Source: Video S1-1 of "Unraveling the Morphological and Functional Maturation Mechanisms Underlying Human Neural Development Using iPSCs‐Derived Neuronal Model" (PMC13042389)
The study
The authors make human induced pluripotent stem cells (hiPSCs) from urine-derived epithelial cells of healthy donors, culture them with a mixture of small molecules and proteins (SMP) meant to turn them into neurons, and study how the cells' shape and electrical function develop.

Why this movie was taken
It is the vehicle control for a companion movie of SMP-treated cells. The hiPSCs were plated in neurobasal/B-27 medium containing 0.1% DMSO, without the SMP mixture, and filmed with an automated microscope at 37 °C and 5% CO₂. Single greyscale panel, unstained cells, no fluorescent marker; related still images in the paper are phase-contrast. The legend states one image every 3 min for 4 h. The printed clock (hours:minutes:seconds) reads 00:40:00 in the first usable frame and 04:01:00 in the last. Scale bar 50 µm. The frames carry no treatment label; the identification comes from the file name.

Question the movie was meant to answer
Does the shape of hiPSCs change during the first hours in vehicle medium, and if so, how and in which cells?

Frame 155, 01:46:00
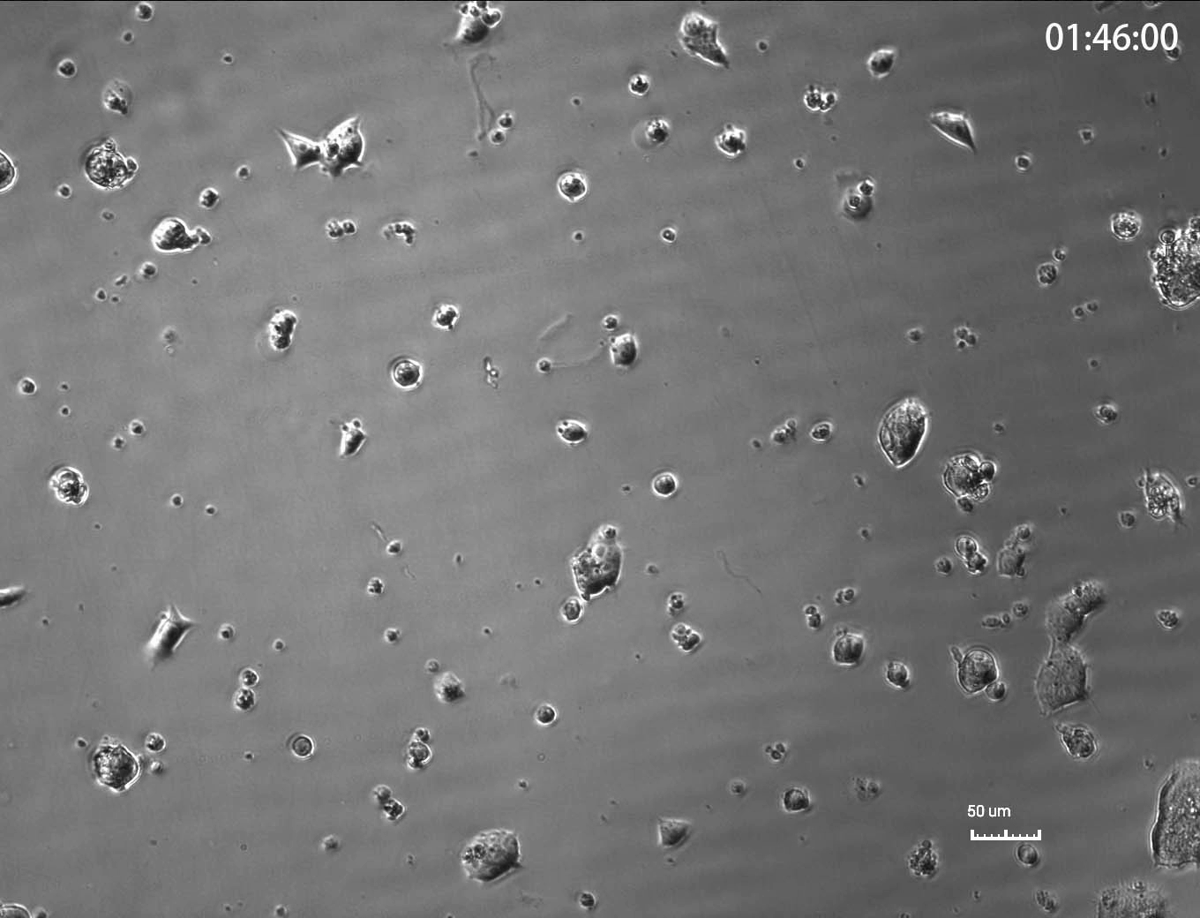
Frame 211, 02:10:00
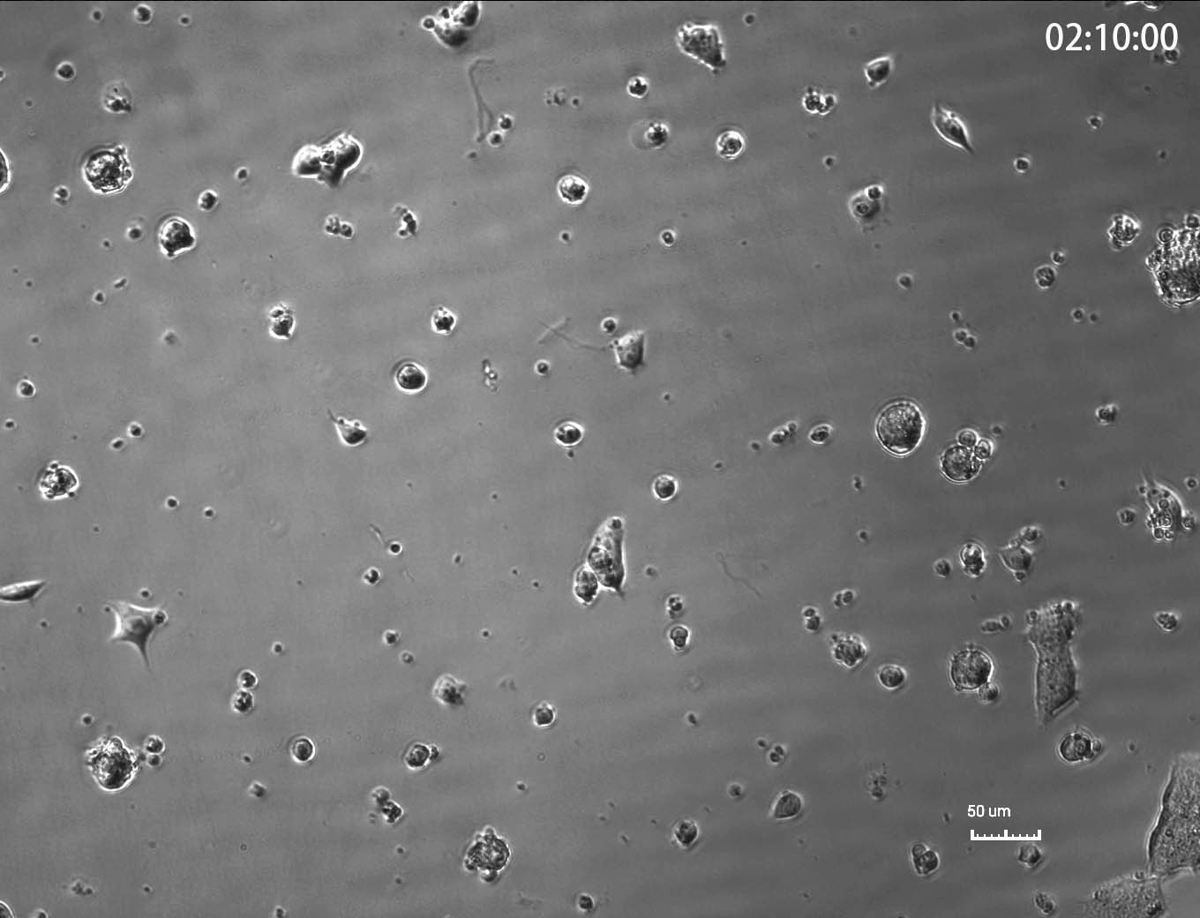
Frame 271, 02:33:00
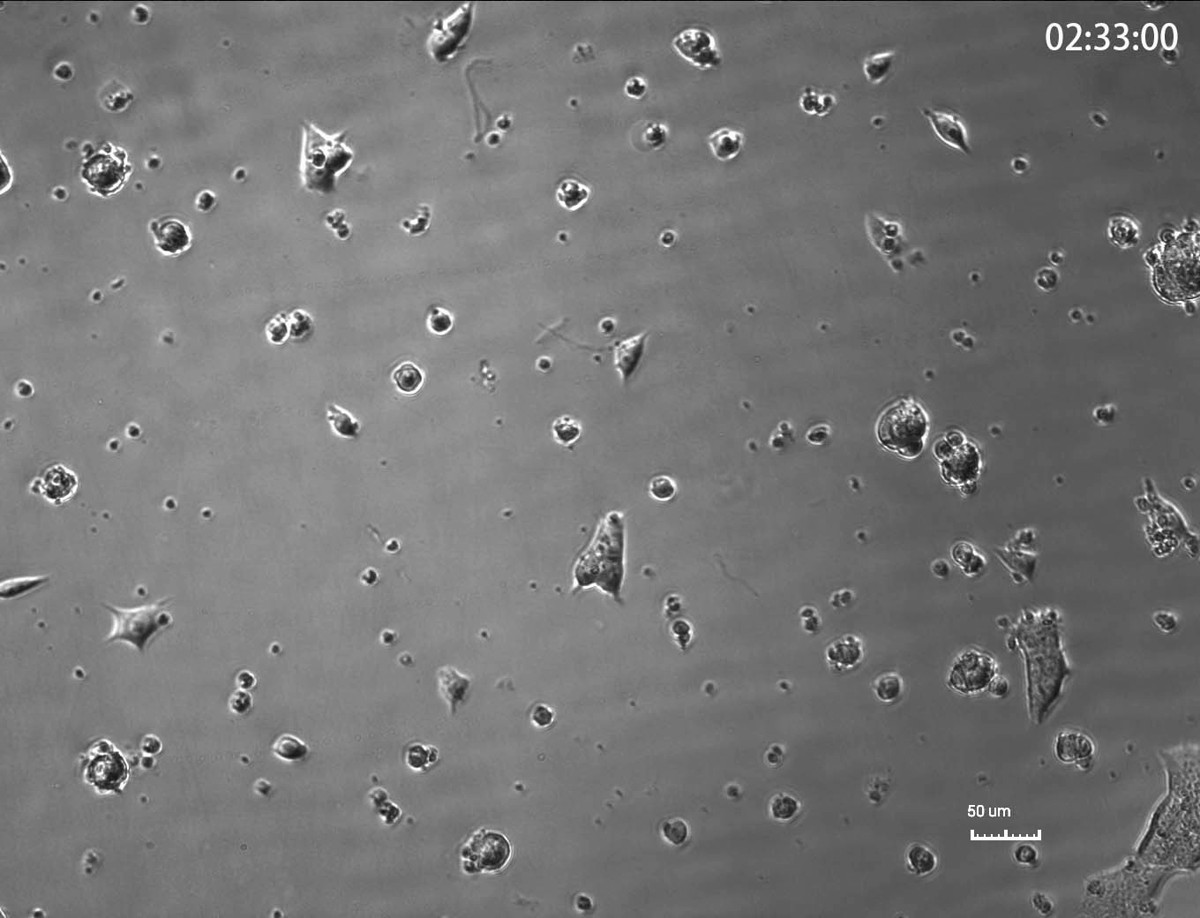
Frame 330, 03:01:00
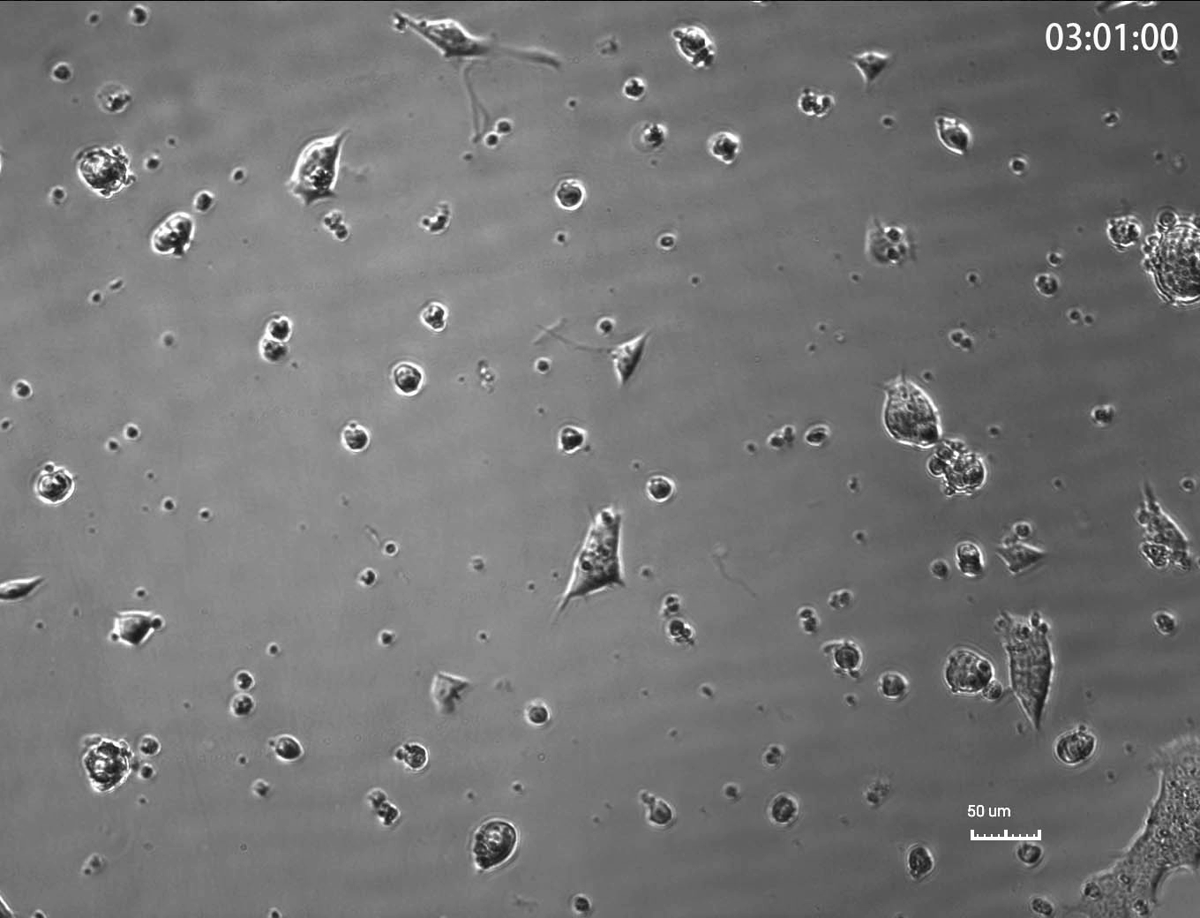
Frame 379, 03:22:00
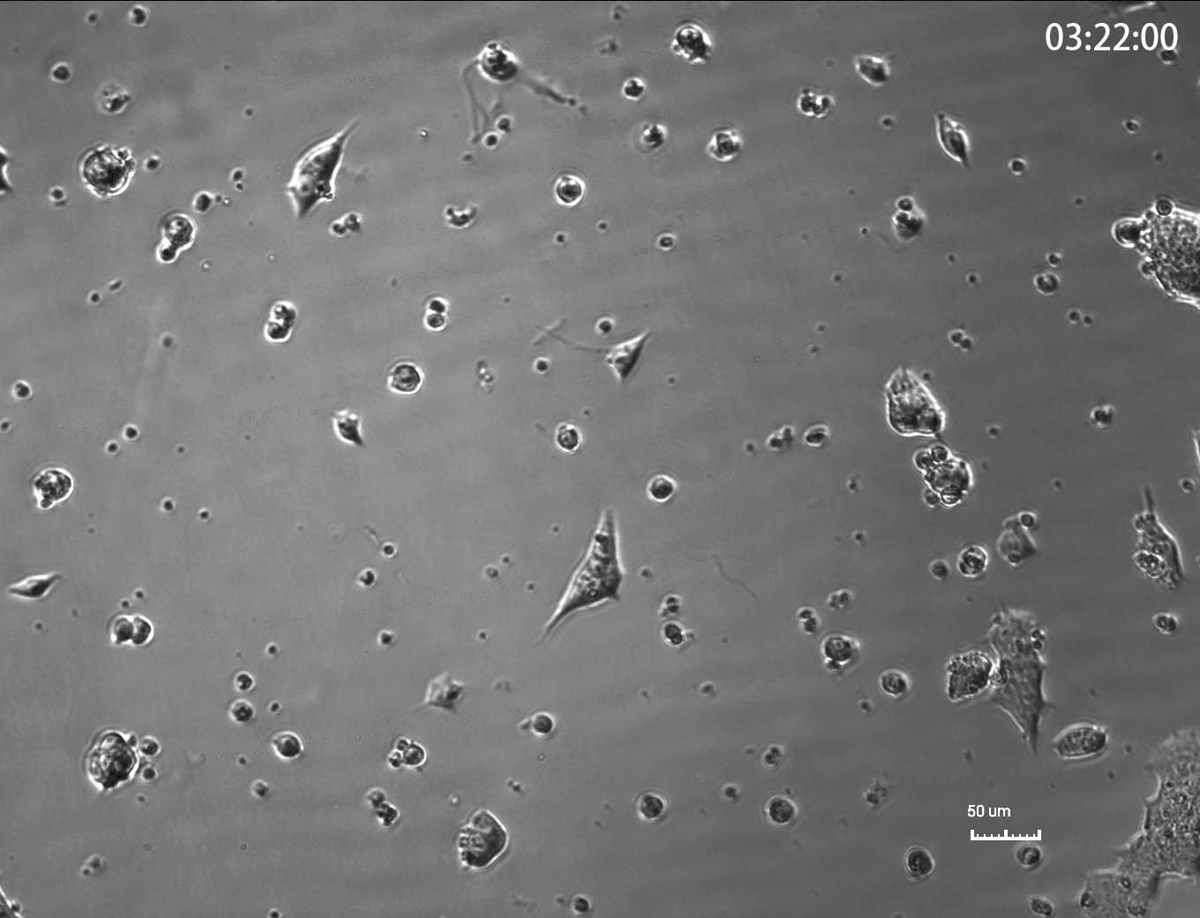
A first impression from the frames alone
A round body rides through the merged pair and ends up on its flank, like an extruded or expelled cell. Seen: from about 01:37 a small round, ring-edged body sits at the bridge between the two joined partners. As they coalesce it lies over the middle (clear at 02:33), then over the lower part as a knobbly mass (03:01-03:19). It reaches the edge at 03:22 and stays on the side as a separate sphere from 03:25 to 04:01. The host body becomes a smooth spindle over the same period. The notes record the merging and tapering but not this body. Established: epithelia extrude dying or surplus cells, and entotic cells can be released again. Inference: compaction into a spindle may go with expulsion of one cell. A vacuole, or a dead cell stuck on top and sliding off, would look similar, and continuity of the body between 3 min steps is my reading.

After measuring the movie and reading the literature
Blebbing body ends up beside a merging cluster
In one clump of merging stem cells, a small round body that keeps changing shape appears on the clump, stays with it for nearly two hours and ends up stuck to its side, most simply a blebbing cell or fragment lying on the surface rather than one pushed out from inside.

Depth, nucleus and death cannot be tested in this phase-contrast movie, so expulsion from inside is not shown. What follows concerns one body on one cluster, 1 of 7 surveyed.

The sequence is real. The file contains 68 distinct images, one every 3 min, without splices. A granular patch on the cluster at 01:13-01:25 becomes a compact ring-edged body by 01:31-01:34. It lies in the notch while the partners coalesce, then over the middle and lower part, and crosses the edge at 03:22-03:28. From 03:31 it is a separate sphere on the flank, still there at 04:01. Steps never exceed 5.6 um, less than its width of about 13 um, and the total path of 37 um is not field drift. The tracker does not prove identity, because 5 of 6 seeds placed elsewhere ended on the same sphere; continuity rests on viewing every image.

The body is active while riding: its lobes rearrange strongly (0.44) while host patches without it hardly change (0.05). After exit it calms to 0.17, close to the host's 0.15 at that time, which speaks against calling it vigorously dying. Pale crescents beyond the outline at 01:55 and 02:01, and a full bright rim over both partners at 01:58 and 02:07, suggest that it is exposed at the surface long before exit. The simplest reading is a blebbing cell or fragment on the surface or in a crevice, left on the flank as the cluster elongates. Squeezing-out of a cluster member remains a serious rival, because the body arises on the cluster.

The comparison narrows the claim. None of 6 other clusters, sampled every 15 min, shows a clear ride and exit; surface bodies or blebs appear on all 6 at some time, and spheres emerge and stay on the flank of one. The central cluster takes a blebbing neighbour in. In the SMP movie 2 followed spheres stay attached without expulsion. So bodies on clusters are ordinary here, and a link with compaction rests on one case.

Figures 1-4 and the searched text and legends do not report it; Figure 3A shows round bodies beside a vehicle clump, as a still. Methods were not found in the readable text. Blebbing of freshly plated human embryonic stem cells is published; only the route of this body is new. A caspase reporter, membrane dye and z-stacks every 10 s would decide.

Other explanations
1. Squeezing-out of a surplus or dying cluster member (about 0.22). For: origin on the cluster; exit as the spindle smooths; spheres emerge on 1 of 6 other clusters. Against: exposed at the surface by 01:55; 5 of 6 other clusters showed no comparable emergence; no closing ring is visible. Without depth it shades into the preferred reading.
2. Vacuole or large host bleb (about 0.05). For: dark vesicle-like spots in hosts. Against: ends as a granular sphere with its own halo outside the outline.
3. Release of an internalised cell, as in entosis (about 0.04). For: a ring within the outline at 02:33. Against: no entry seen, blebs beyond the outline long before exit, no cavity left.
4. One body replaced by another between images (about 0.03). For: strong shape change and a non-discriminating tracker. Against: position is continuous by eye in every image.
5. Drifting particle landing at 03:25 (about 0.01). Against: 03:22, 03:25 and 03:28 show it crossing the edge.

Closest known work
Nearest opened: PMC6414319 (passages). Same: freshly plated human pluripotent cells bleb, dynamically or in apoptosis, over the first hours; detached cells eventually die. Differs: it characterises single plated cells, and its bleb retraction times (about 22 s and 64 s) cannot be resolved at 3 min. Left as new: only the route of one blebbing body over a merging cluster to its flank.
PMC4585647 (opened; searched words gave no match): social behaviour of human pluripotent cells in time-lapse; setting only.
Not opened, abstracts only: PMC7349681 (epithelial extrusion review, monolayers); PMC5101832 (embryonic stem cells entering mesenchymal cells by entosis); PMC8085119 (apoptotic cells in mouse blastocysts taken up by neighbours).

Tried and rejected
Drift, repeats and splices as the cause: rejected. Landing particle: rejected. Tracker as proof of identity: rejected, 5 of 6 wrong seeds converge. Host texture as the source of the shape change: rejected while riding (0.05 against 0.44), not after exit (0.15 against 0.17). Merging regularly expels a body: not supported, 0 of 6 other clusters; the central cluster instead takes in a blebbing neighbour at about 01:52-02:40. Riding spheres special to vehicle: rejected, 2 followed in SMP. Not done: a count of blebbing bodies in vehicle versus SMP. A first cluster survey was badly framed and is replaced by a check.

